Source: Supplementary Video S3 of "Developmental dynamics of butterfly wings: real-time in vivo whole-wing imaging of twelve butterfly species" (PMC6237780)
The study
The authors film whole wings in living butterfly pupae, from soon after pupation to eclosion, to compare wing tissue changes and colour-pattern development across nymphalid, lycaenid and pierid species.

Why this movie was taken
It extends the work to another nymphalid, the Indian red admiral Vanessa indica, wild-collected stock without genetic modification. Within 30 min of pupation the right pupal forewing was lifted with forceps, exposing the ventral forewing and the dorsal hindwing, and both were covered with transparent plastic wrap. Both wings stayed alive in this individual. It is a single view of one pupa in ordinary colour photography (Canon EOS 40D, 60 mm macro lens); there are no stains or reporters, so colours are those of the tissue itself, plus reflections. Recording began within 1 h of pupation, with one photograph per minute. The real time between successive distinct movie frames is not stated, and no clock or scale bar is visible in the frames supplied.

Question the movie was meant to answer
How do the size, edges, movement, transparency and colour of the forewing and hindwing change during pupal life, and where and when does each colour appear?

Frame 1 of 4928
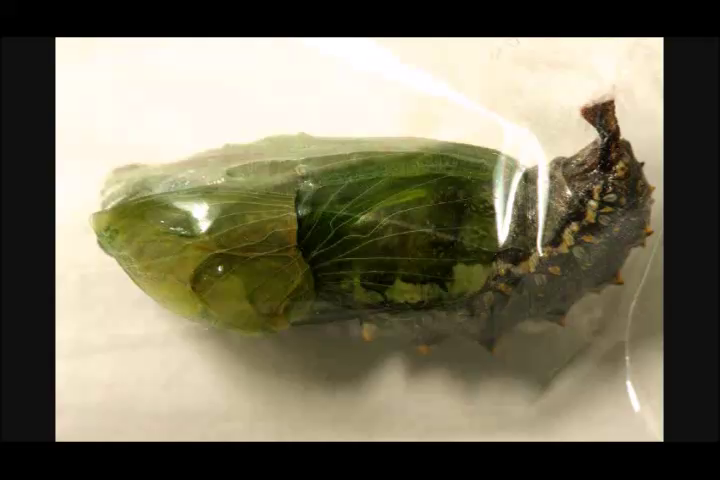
Each pupal wing is a flattened sac of two epithelial sheets, dorsal and ventral, enclosing haemolymph and air-filled tracheae. In butterflies generally, epidermal cells in these sheets produce the scale cells. Signals from organisers such as eyespot centres and the wing margin assign scale fates early, while the pigments and scale nanostructures that show those fates appear mostly late in pupal life. The future wing edge is set inside the pupal outline, by cell death beyond it or by the sheets shrinking (PMC3931798, PMC8320941), and haemolymph movement and contractions can shift the tissue. Lifting the forewing exposes its ventral side and the dorsal hindwing, so this movie can test when each wing changes size, edge, transparency and colour.

Within about an hour of pupation, both wings are still thin, unpigmented and translucent. The forewing, folded toward the head, and the hindwing, over the abdomen, show tracheae as pale branching lines; those of the hindwing fan out from its base near the hinge. The dark green tone of the hindwing and the pale lobed patches along one side probably belong to the body beneath, perhaps fat body or haemolymph, rather than to wing pigment. The abdomen looks dark with yellowish patches, probably body pigment seen through cuticle that is still soft and translucent. No scale colour or adult pattern is visible, which fits a wing whose pattern is not yet expressed as pigment.

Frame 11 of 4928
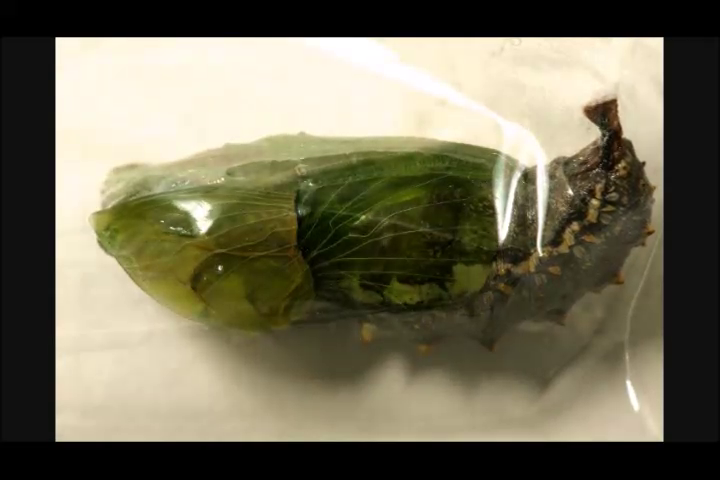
Both wings remain in the early, unpigmented state. The forewing and hindwing keep their outlines, the hindwing tracheae still fan from the hinge along the same paths, and no scale colour has appeared. The epithelia are therefore not visibly expanding, retracting or losing their margins over this short stretch. Any scale-fate signalling or cell division under way now would not show in unstained tissue.

Beneath the hindwing, the pale lobes look slightly reshaped, with more dark space between them, while the tracheae above hold their positions. That fits the earlier reading that the lobes lie in the body rather than the wing. They may be fat body shifted by haemolymph or small abdominal movements, and the slight displacement of the cremaster (the tail hook) suggests the abdomen did move a little. The abdominal cuticle may also be darkening as it tans, but the whole image is slightly dimmer, so that remains uncertain.

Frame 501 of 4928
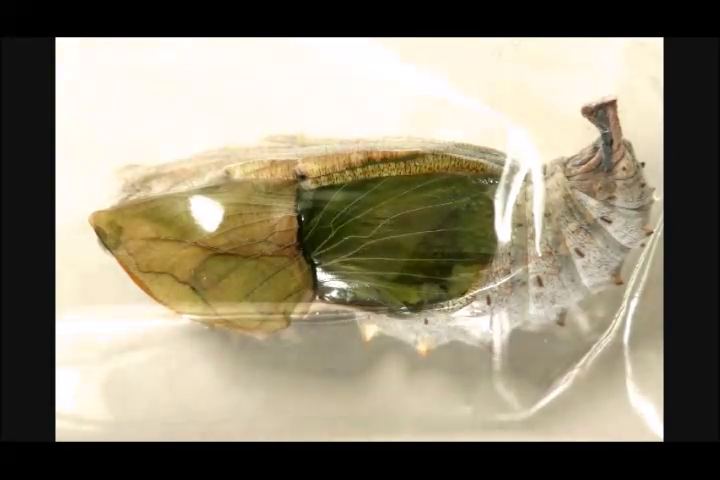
The pupa has hardened and tanned the cuticle it normally shows to the outside, while the hindwing exposed by the surgery has stayed thin and clear. The forewing shifts from green to olive-tan with brown edges and dark branching lines, and a jagged dark line becomes clear just inside its outer edge. The stippled strip beside the hindwing, probably the sheath of an antenna, turns yellow-brown. Most of this happens early in the interval, then slows. In insects, newly secreted cuticle is cross-linked by quinones after moulting, which probably explains it. In the forewing, the tan may come largely from its outer, dorsal cuticle seen through the ventral sheet.

The abdomen turns from dark to opaque grey as its yellowish patches fade, beyond what the late brightening explains. This supports the reading that body pigment had been showing through soft cuticle, which has now become opaque.

Hindwing tracheae keep their fan, and the pale lobes beneath it become less distinct, consistent with shifting fat body. Neither wing shows adult scale colour or clear retraction.

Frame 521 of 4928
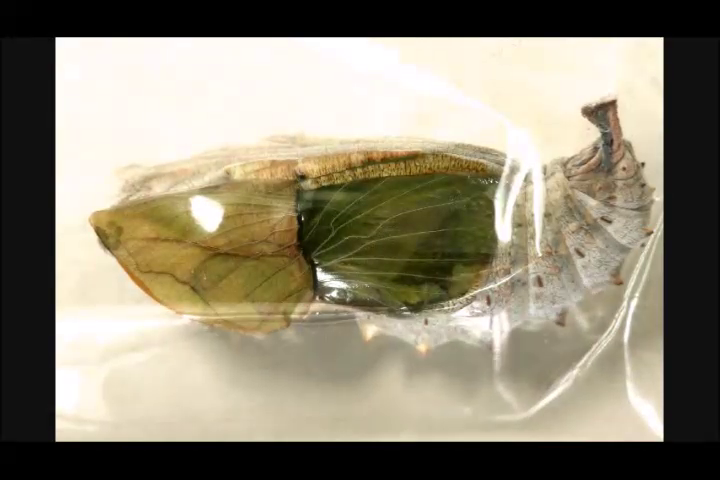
The tanned pupa has reached a quiet phase: the forewing keeps its olive-tan colour and brown edges, and the abdominal cuticle stays opaque grey. This supports the earlier reading that hardening happened mostly early and then slowed. Neither wing visibly retracts or expands, and no adult scale colour appears.

The only hint of activity lies beneath the hindwing, where the borders between dark and paler green areas blur and shift slightly while the tracheae above keep their paths. Haemolymph is probably nudging fat body or other abdominal contents under a still-transparent wing, but the change is small enough that I would not claim a definite displacement. The abdominal segments and their tubercles stay in place, so there is no sign of a body-wide contraction. Scale cells may be differentiating in both wings, but without pigment this would be invisible here.

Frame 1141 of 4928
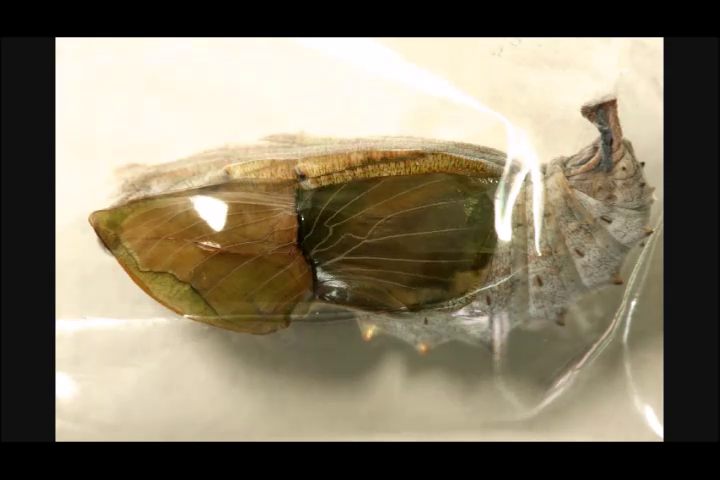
The hindwing has begun to contract in brief pulses. Several times from about frame 694 onward its tracheae jump toward the middle of the wing and return within about 18 frames, by up to about 2% of the exposed wing's length. The forewing, abdomen and antennal strip stay still, so this is movement of the wing and not of the pupa. Similar slow pulses occur in Junonia orithya pupal wings at 20–80 h, before the tissue turns opaque; their mechanism is unknown (PMC3931798). Between pulses the tracheae come back almost to their old paths.

Both wings also lose their green tone and turn brown without showing any adult pattern. The browning is gradual and hides the lobed texture beneath the hindwing. It probably reflects changing haemolymph or body contents seen through the wing, or less transparent epithelia; scale pigment is less likely without pattern elements.

In the forewing, the dark branching lines fade and pale tracheae become clearer. The jagged dark line near the outer margin stays where it was, but the brown sheet inside it starts to draw back from it, first near the apex, so green shows beyond its edge. The ventral epithelium may be starting to withdraw from the periphery. A small bright lens also opens in mid-forewing, perhaps a pocket of air.

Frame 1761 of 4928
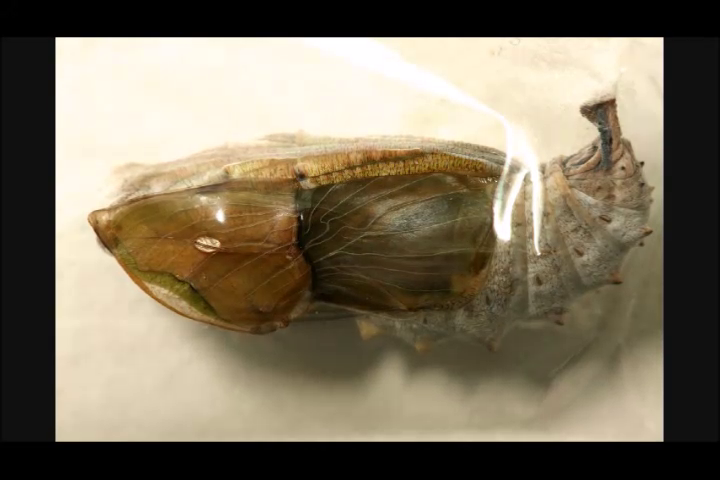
The wing sheets are now moving. The hindwing still contracts in brief pulses, strong near frame 1207 and weaker afterwards. Between about 1400 and 1600 its tracheae also slide, lastingly, toward the antennal side, by roughly 4% of the exposed wing's width, and they become traceable farther toward the outer margin, over what was a green pocket. The forewing, antennal strip and abdomen do not share this shift. In J. orithya, wing area increases after the contraction pulses (PMC3931798), so the sheet may be stretching here too.

In the forewing, the brown sheet keeps drawing back from the fixed jagged line until about frame 1500, opening a pale green gap about a quarter as wide as the strip beyond it, then starts to return. From about 1450 the outermost part of that strip turns pale and see-through, and this front advances inward. In the lycaenid Zizeeria maha, the ventral epithelium shrinks, the dorsal one then leaves the pupal cuticle, and the ventral one re-expands to meet it (PMC8320941). The order fits, though which sheet is which cannot be seen here, nor any cell death.

A speckled silvery patch brightens in the hindwing's centre while the rest clouds only slightly. Glare from the moving surface could explain the patch. Neither wing shows adult pattern.

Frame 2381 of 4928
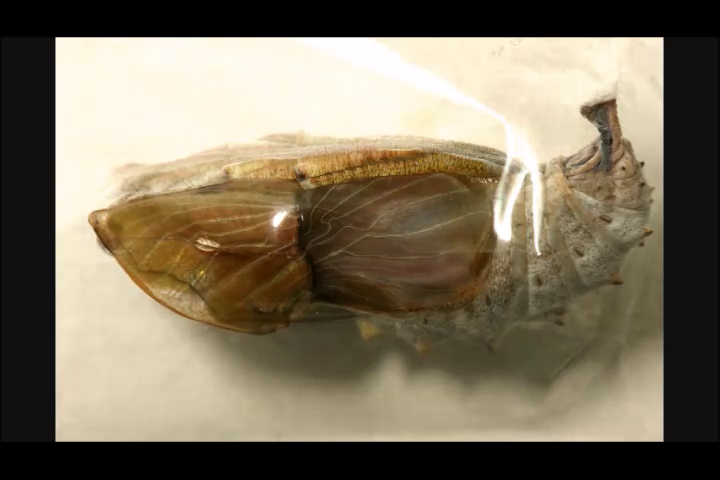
The moving phase ends and the hindwing starts to cloud across its whole surface. The last clear contraction pulses, weaker than the early ones, fall near frames 1774–1936; after that the tracheae hold almost still. The silvery speckled patch at the centre fades, and a smoother pinkish-grey haze replaces it between the tracheae, slowly at first and faster from about 2350. The patch was therefore probably largely surface glare, whereas the haze is probably light scattered by unpigmented scales over brown body contents. Early red pigment is possible, but the tint is diffuse and forms no pattern. The haze ends in a rounded edge inside an amber rim, which may mark the true wing margin within the surrounding cuticle.

In the forewing, the brown sheet returns to the jagged line by about 1800, closing the pale green gap, and the see-through front stops after crossing more than half of the strip beyond that line. The last green there fades to tan. This fits two sheets meeting at a new wing edge inside the old pupal outline, as described in Z. maha (PMC8320941). Later, the wing alternates darker brown and pale streaks along its veins, perhaps from thickening epithelium or shifting fluid. Abdominal changes are only passing wrap creases.

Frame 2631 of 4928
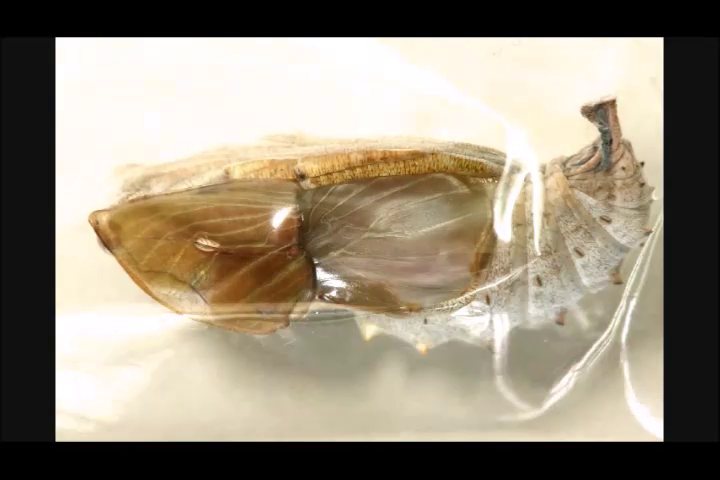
The hindwing is losing its transparency quickly. Its surface between the tracheae brightens by about a third before the side lighting changes, while the forewing barely changes, so this is tissue whitening. It continues as the lighting rises, when the hindwing gains far more than the forewing; illumination adds to the final paleness but does not account for most of it. Unpigmented scales growing over the epithelium would scatter light this way. In other butterflies the tissue likewise becomes whitish as scales elongate, after the sheets have met (PMC8320941).

A clear brown wedge near the forewing overlap remains free of haze, and its border with the clouded area becomes easier to see. This supports the reading that the haze belongs to the wing itself, while the wedge may be thinner tissue or cuticle outside the scale-bearing region. The pink tint does not resolve into pattern elements, which weakens the case for early red pigment.

The forewing keeps its brown and pale streaks along the veins, and its jagged line and pale periphery hold position, so the withdrawal from the outer cuticle has stopped. The hindwing no longer pulses visibly, the abdomen shows no clear contraction, and no adult scale colour is evident.

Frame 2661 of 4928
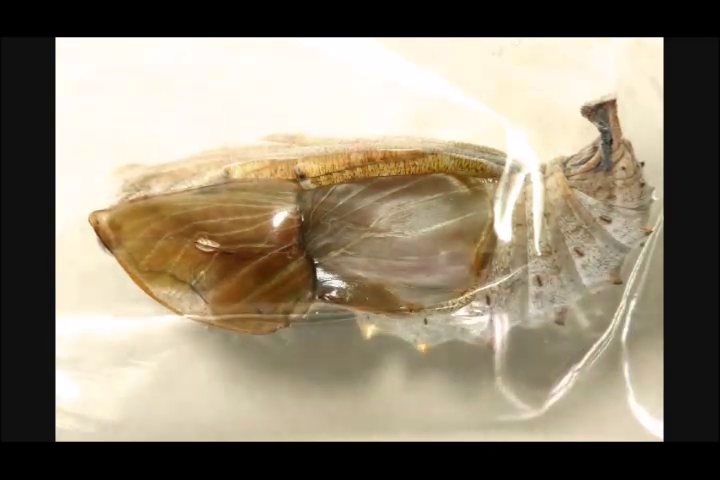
Neither wing visibly changes over this short interval; any further whitening of the hindwing is too small to separate from the falling light. The hindwing keeps its pinkish-grey haze between unchanged tracheae, and the clear brown wedge beside the forewing and the amber rim at the abdominal end hold their borders. The slightly duller, yellower tone is shared with the background, so it reflects lighting rather than pigment appearing in the wing.

The haze keeps its extent and borders as the light shifts, which supports its being a property of the tissue, probably unpigmented scales, though surface glare may still add to the palest central area. In the forewing, the vein streaks, jagged line and pale periphery stay put, so there is no renewed withdrawal. The tracheae and abdominal segments also keep their positions, giving no sign of a contraction. Scale cells may still be laying down cuticle in both wings, but neither wing yet shows adult colour or pattern.

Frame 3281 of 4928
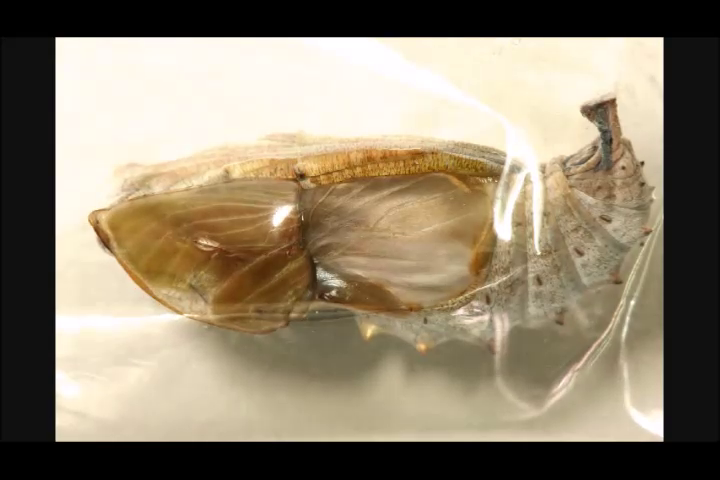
The hindwing finishes most of its whitening early in this interval and then nearly stops changing. When the side lighting falls, between about frames 2700 and 2850, the wing stays as pale as it was in the brighter light and its centre becomes paler still; afterwards it brightens only slightly. Its pinkish-grey haze becomes a more even, warm beige, and the tracheae toward the abdominal end stand out less sharply. The haze stays when the glare on the neighbouring brown wedge disappears, so it belongs to the tissue. A full layer of unpigmented scales would scatter light this way, and the pause resembles the relatively dormant white-tissue stage known from other butterflies (PMC8320941). Changing body contents beneath could add to the warmer tone. The fading pink further weakens the case for early red pigment.

The forewing becomes slightly paler and more uniformly olive-tan, with less contrast between its dark and pale vein streaks, perhaps as its own epithelium clouds, later and more slowly than the hindwing's. Its jagged line and the hindwing's amber rim hold position, so neither wing visibly retracts. No pattern element has appeared in either wing.

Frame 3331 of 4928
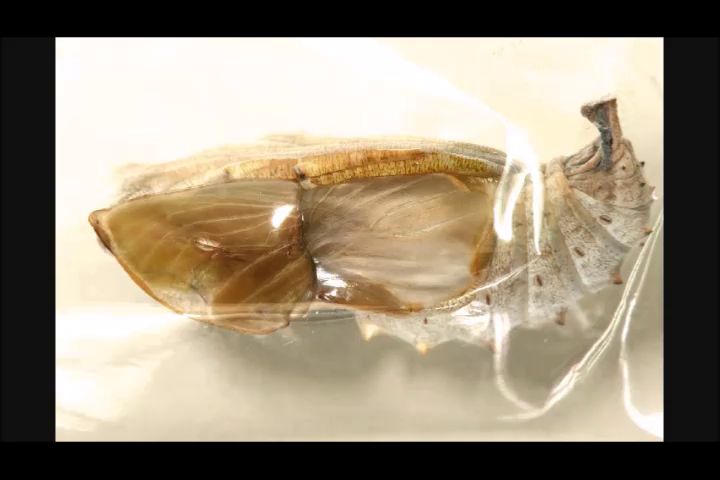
Neither wing visibly moves on to a new stage in this short interval, so the slow clouding of the hindwing continues below what can be seen. The hindwing keeps its even beige haze between tracheae that hold their paths, and the haze still stops at the same borders with the clear brown wedge and the amber rim. The wedge looks brighter and more orange-brown, but its shine returns together with a brighter background, so this is side lighting on smooth, unclouded tissue or cuticle and not new pigment.

The haze changes little while the wedge glints, which again suggests that the two surfaces differ, with light-scattering, probably unpigmented scales on the hindwing proper. The forewing keeps its vein streaks and jagged boundary, and the abdominal segments stay in place, so there is no sign of retraction or contraction. Scale cells may be preparing for pigment synthesis, but neither wing shows adult colour yet.

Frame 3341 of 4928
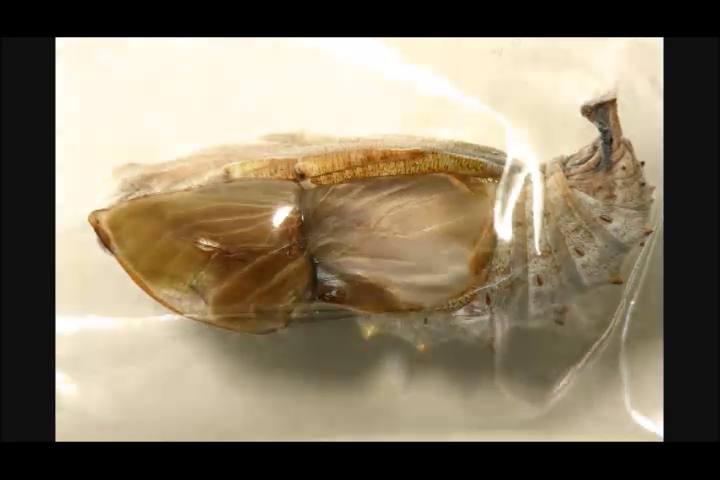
Neither wing visibly changes over this short interval, so the system remains in its slow, pre-pigment phase. The hindwing keeps its beige haze between unchanged tracheae, with the same borders at the brown wedge and amber rim. Its slightly pinker, duller tone arrives as side lighting falls across the abdomen and background too, so I would not read it as red pigment starting to form.

The wedge loses much of its shine while the hindwing proper stays pale, which repeats the earlier contrast: smooth tissue or cuticle in the wedge, and a diffusely scattering layer, probably unpigmented scales, on the wing. The forewing keeps its vein streaks and jagged boundary, and the abdominal segments and tubercles hold position, so neither retraction nor a contraction is evident. Scale cells may still be maturing, but the frames show no adult colour or pattern in either wing.

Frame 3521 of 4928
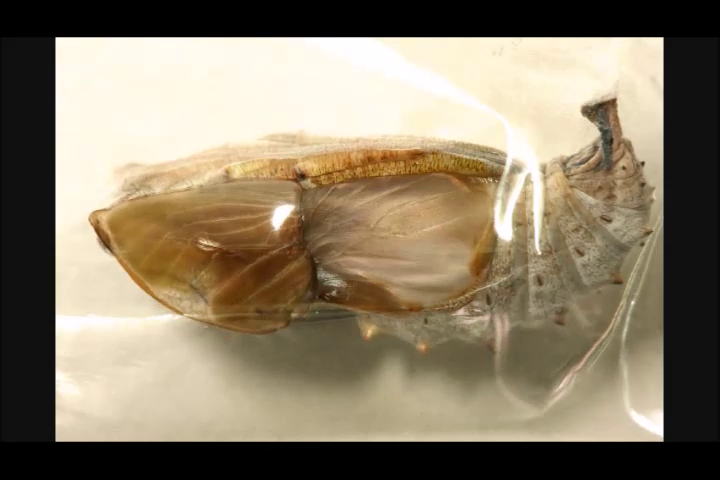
Both wings remain in the slow pre-pigment phase, but the hindwing's cloudy layer may be becoming more even. The olive-brown area toward the body side now looks closer to the pinkish-beige of the rest, although fine tracheae still show through it. This would fit unpigmented scales maturing across the remaining clearer tissue, with fading green in the body contents beneath as an alternative. The change is small, and side lighting rises and then partly falls during the interval, so I hold it loosely.

The forewing looks slightly warmer brown in its central part, with its pale veins a little clearer. It forms no bands or spots, so thickening tissue or altered fluid is more likely than adult pigment. The hindwing's amber rim and the forewing's jagged boundary stay in place, and the abdominal segments keep their positions, giving no evidence of retraction or contraction. The brightening lines across the abdomen are wrap creases, not tissue.

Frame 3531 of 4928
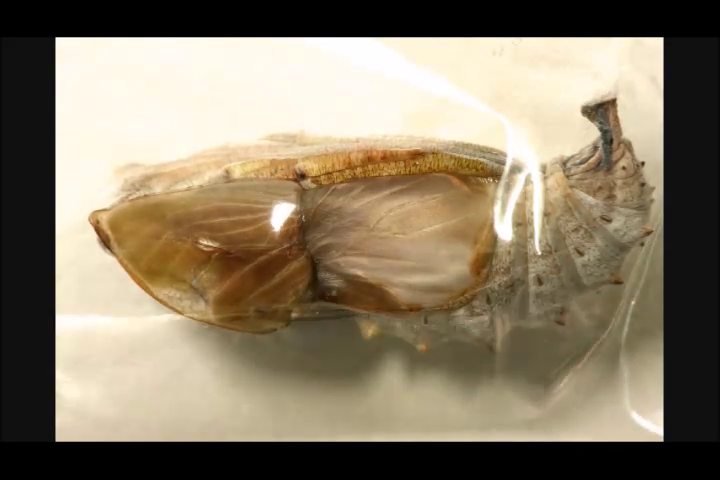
Neither wing visibly changes over this short interval, so both stay in the slow phase before adult pigment. The hindwing keeps its pinkish-beige haze between tracheae that hold their paths, and its borders with the brown wedge and the amber rim do not move. Its slightly greyer tone comes as side lighting falls across the abdomen and background too, so it is not evidence of dark pigment forming.

The hindwing's body side stays close in tone to the rest despite the dimmer light. This modestly supports the previous note's reading of a more even cloudy layer, probably unpigmented scales, though fading body contents beneath could still contribute. The forewing keeps its warm brown centre, pale veins and jagged boundary, with no bands or spots. The abdominal segments and their tubercles hold position, so neither contraction nor wing retraction is evident. Scale cells may be maturing further, but unstained tissue would not show this yet.

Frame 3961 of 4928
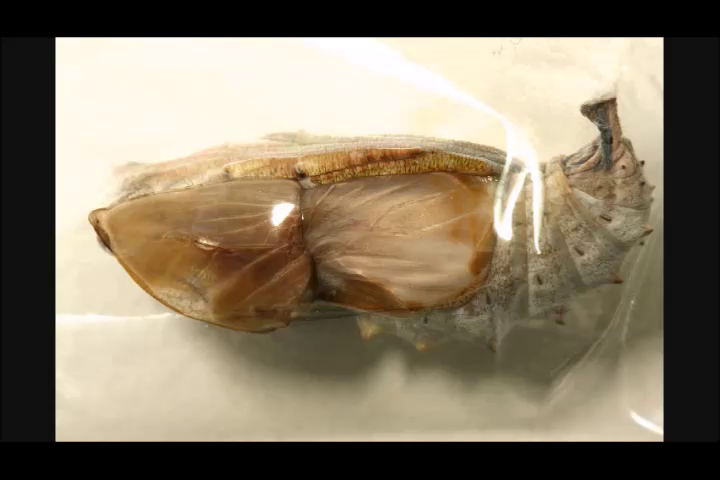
The hindwing is probably beginning to make its first adult pigment. A diffuse orange-brown patch appears from about frame 3900 along its outer margin, beside the older amber rim, and reaches into tissue that was pale beige until then. The side lighting is back near its starting level, and the rest of the hindwing stays paler, so illumination does not explain the patch. The dorsal hindwing of adult *V. indica* carries an orange band along this margin, and in nymphalids ommochromes generally appear before melanins (PMC4815134). The patch fits that place and order, but it covers only part of the margin and has no clear spots. Fluid or the underlying cuticle showing through clearer tissue therefore remains possible.

Earlier and more gradually, the forewing turns paler and loses much of its olive tone, most clearly toward its apex, while the already pale hindwing hardly changes. The forewing's own scales are probably growing and clouding it, later than in the hindwing. It forms no bands yet. Neither wing clearly retracts, and the abdomen holds position.

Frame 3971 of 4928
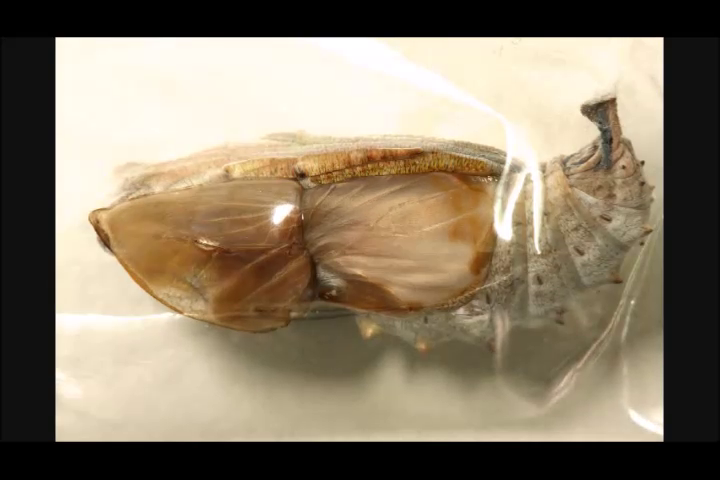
The hindwing's marginal patch is probably still gaining pigment, but the step is small. While the side lighting brightens the rest of the wing, the patch gains less and so becomes slightly more orange relative to the pale beige tissue beside it. Its extent hardly changes, and a paler centre is starting to show within its lower part, nearer the amber rim. That behaviour is hard to explain by lighting and supports a real change in the tissue.

The patch's edge is still blotchy, and its denser core lies against the older amber rim, which is close in tone to the clear brown wedge. Fluid, or a change in contact between wing and overlying cuticle that lets brown tissue show through, therefore cannot be excluded yet. Pigment should later resolve into a band with spots.

The forewing keeps its brown centre and pale veins without pattern. The abdominal segments hold position, so there is no sign of a contraction; the brightening lines across them are wrap creases.

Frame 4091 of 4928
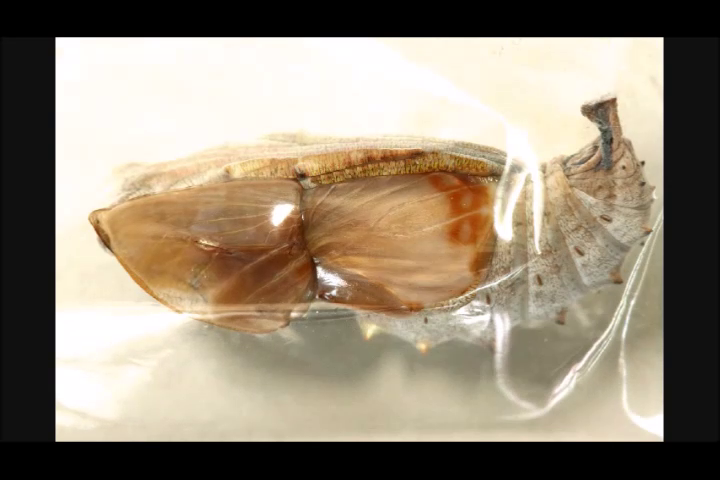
The hindwing is now making adult pigment: scale cells along its outer margin are filling with orange-red, and the pattern is resolving. The earlier blotchy patch deepens steadily, continuing after the lighting has settled, and becomes a band on the half of the margin nearest the stippled strip. Paler rounded spots stay open within it, at least two of them separated by a wing vein. This is what the last note asked for, so fluid or underlying cuticle is now much less likely to explain the patch.

The place matches the adult's orange marginal band, and the pigment is probably ommochrome, as in related nymphalids. The pale spots probably hold scale cells fated to become the band's black spots. In other butterflies melanin comes later, so these cells would still be unpigmented.

Most of the remaining hindwing is only slightly warmer beige, without dark pigment. The forewing shows no bands, so colour is appearing regionally, and first on the exposed hindwing.

